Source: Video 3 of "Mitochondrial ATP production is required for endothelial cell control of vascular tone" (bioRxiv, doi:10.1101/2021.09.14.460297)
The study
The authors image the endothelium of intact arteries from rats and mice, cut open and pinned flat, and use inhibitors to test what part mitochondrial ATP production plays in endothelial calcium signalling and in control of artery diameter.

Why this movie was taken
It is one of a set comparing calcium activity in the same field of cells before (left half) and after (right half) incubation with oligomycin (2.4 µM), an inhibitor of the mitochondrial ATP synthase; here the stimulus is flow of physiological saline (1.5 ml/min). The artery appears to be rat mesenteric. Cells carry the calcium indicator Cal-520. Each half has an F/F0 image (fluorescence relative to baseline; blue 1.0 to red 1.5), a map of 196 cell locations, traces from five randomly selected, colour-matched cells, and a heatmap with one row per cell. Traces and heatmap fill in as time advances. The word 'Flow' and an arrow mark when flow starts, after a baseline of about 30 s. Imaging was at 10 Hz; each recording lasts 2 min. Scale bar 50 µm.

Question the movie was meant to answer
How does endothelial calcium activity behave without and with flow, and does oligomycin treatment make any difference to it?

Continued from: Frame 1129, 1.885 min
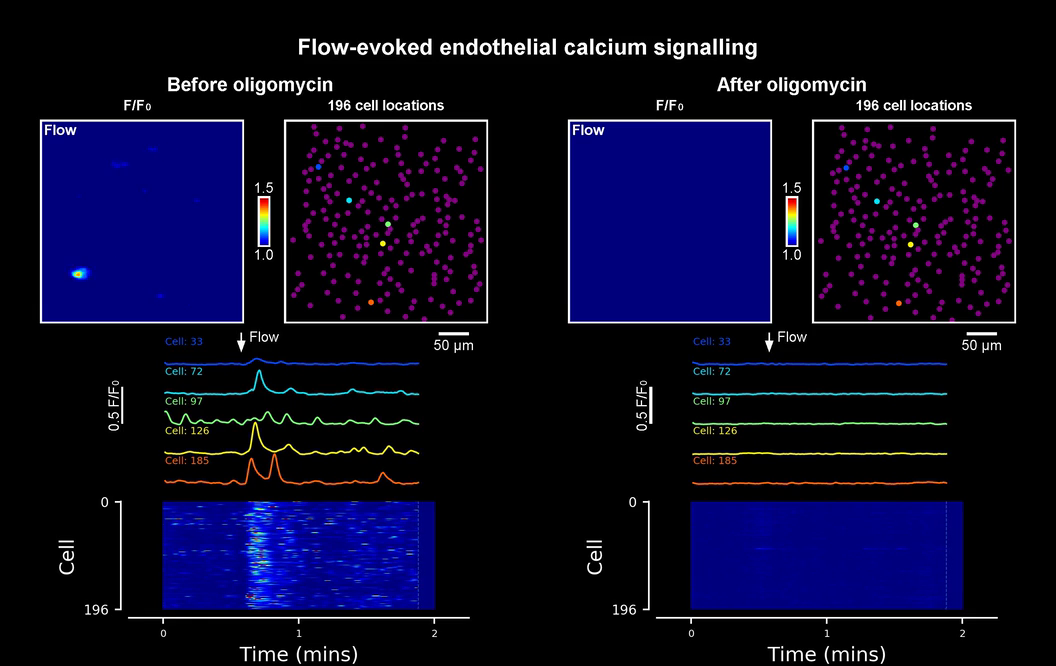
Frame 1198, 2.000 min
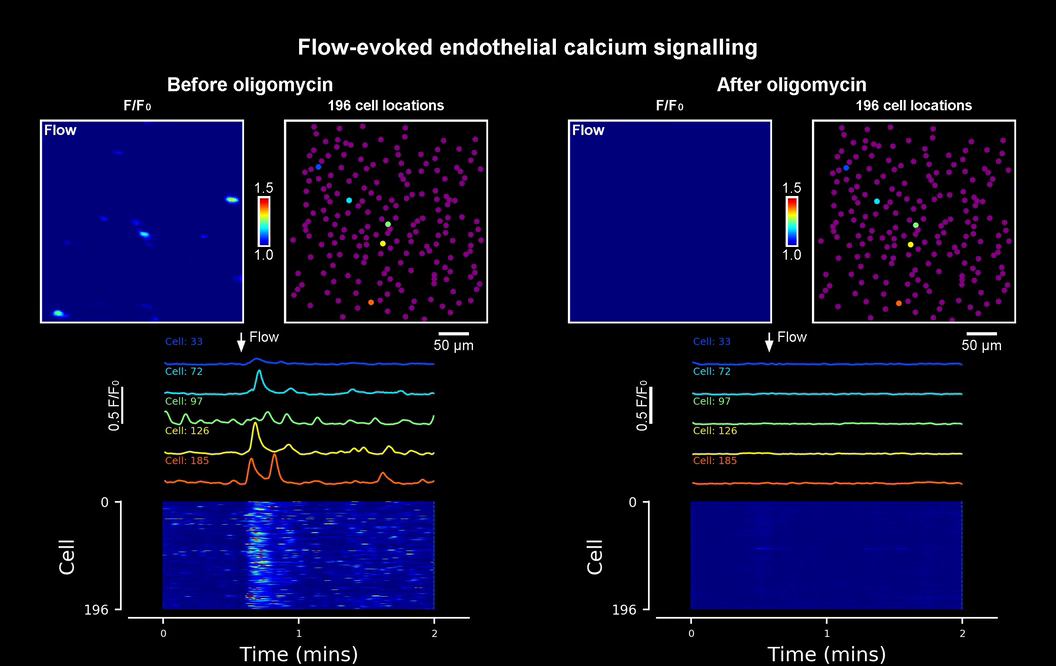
The untreated endothelium ends two minutes of recording still excitable after about 86 s of flow, firing as separate cells. The strong late site fades within about 2 s, and a second focus less than one cell spacing away then brightens in its turn, so release probably spread within one cell or into its neighbour. The sheet is nearly silent at about 118 s, yet 2 s later three widely separated sites are bright, with no front linking them. Cell 97 rises as a site beside it lights up, about 13 s after its previous small event, in keeping with its slowed rhythm. Cell 185 gives only a small bump.

After oligomycin, all five cells stay flat to the end, and the heatmap is almost featureless: resting firing, the flow transient and repeats are all missing. Mitochondrial ATP therefore appears necessary, with glycolysis unable to compensate here. Earlier work on rat arteries agrees for resting events: oligomycin alone nearly abolished them, removing glucose did not reduce them, and oligomycin left the ionomycin-releasable store unchanged (PMC6341391). Empty stores are therefore an unlikely cause, leaving IP3 production or receptor opening as candidates. Without washout or a time control in this movie, run-down or lost viability cannot be excluded.

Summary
The endothelium senses flow as a sheet of cells that each release calcium at their own threshold; other work on rat carotid endothelium attributes flow-evoked release to phospholipase C and IP3 receptors, with entry sustaining it (PMC5157078). Before oligomycin, a small subset of cells fired brief, local events at rest for about 33 s. Within about 2 to 5 s of flow starting (0.557 to 0.647 min), cells across the sheet were recruited without an advancing front. Individual transients peaked seconds apart and decayed within seconds, although flow continued, probably as release channels closed and pumps cleared calcium. Mass recruitment ended by about 47 s (0.78 min), but average calcium held near a third of its peak until about 58 s. Cells then fired separately until 2.000 min, mostly more often than at rest: cell 185 refired fully after about 10 s, cells 72 and 126 gave smaller repeats after about 14 s, and cell 97 slowed from about 7 s between events to 11 to 15 s. After oligomycin, the five traced cells stayed flat throughout and the heatmap was almost featureless, so resting firing, the flow transient and later repeats were essentially absent.

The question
Before oligomycin, resting activity is sparse and local; flow evokes a strong transient in nearly all cells, then scattered firing. After oligomycin, activity is almost abolished both without and with flow. The movie clearly answers how activity differs between the recordings: compare the halves at 0.251 and 0.501 min for rest, 0.647 to 0.742 min for the transient, and 0.872 to 2.000 min for later firing. It only partly answers whether ATP synthase block is the cause. One field is shown, without vehicle control or washout, ATP was not measured, and F/F0 hides altered resting calcium. In the companion acetylcholine movie, apparently of the same field, about 30% of heatmap rows still rise weakly after oligomycin, against all of them before, which argues against general cell death but not against run-down. Earlier work found the releasable store unchanged by oligomycin (PMC6341391), pointing to IP3 production or receptor opening.

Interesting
First, resting activity predicts flow sensitivity poorly. Cell 97 fires often at rest but barely joins the transient, cells 126 and 185 respond strongly, and across the sheet the link is weak. This need not mean separate populations: in the companion resting movie cell 185 fires strongly, so who is active changes between recordings. Confidence is moderate; repeat rest and flow several times, rank all 196 cells, then map receptors.

Second, the response adapts under continuous flow, yet cell 185 refires fully after 10 s and one site fires strongly at both 52 and 99 s. Falling drive or receptor inactivation seems likelier than empty stores. I am fairly sure of the adaptation, unsure of its cause; step flow up, photorelease caged IP3 and measure store calcium.

Third, nearby cells fire together more than chance allows. Sites within about one cell spacing start some 2 s apart, against 3 s when positions are shuffled, and the effect is gone beyond about 30 µm. This fits short-range relay or clusters of similar sensitivity (PMC4836367), though the closest pairs may sample one event. Confidence is moderate; block gap junctions. Blocking extracellular ATP signalling did not alter flow responses in rat carotid (PMC5157078), so muscarinic block is the better second test.

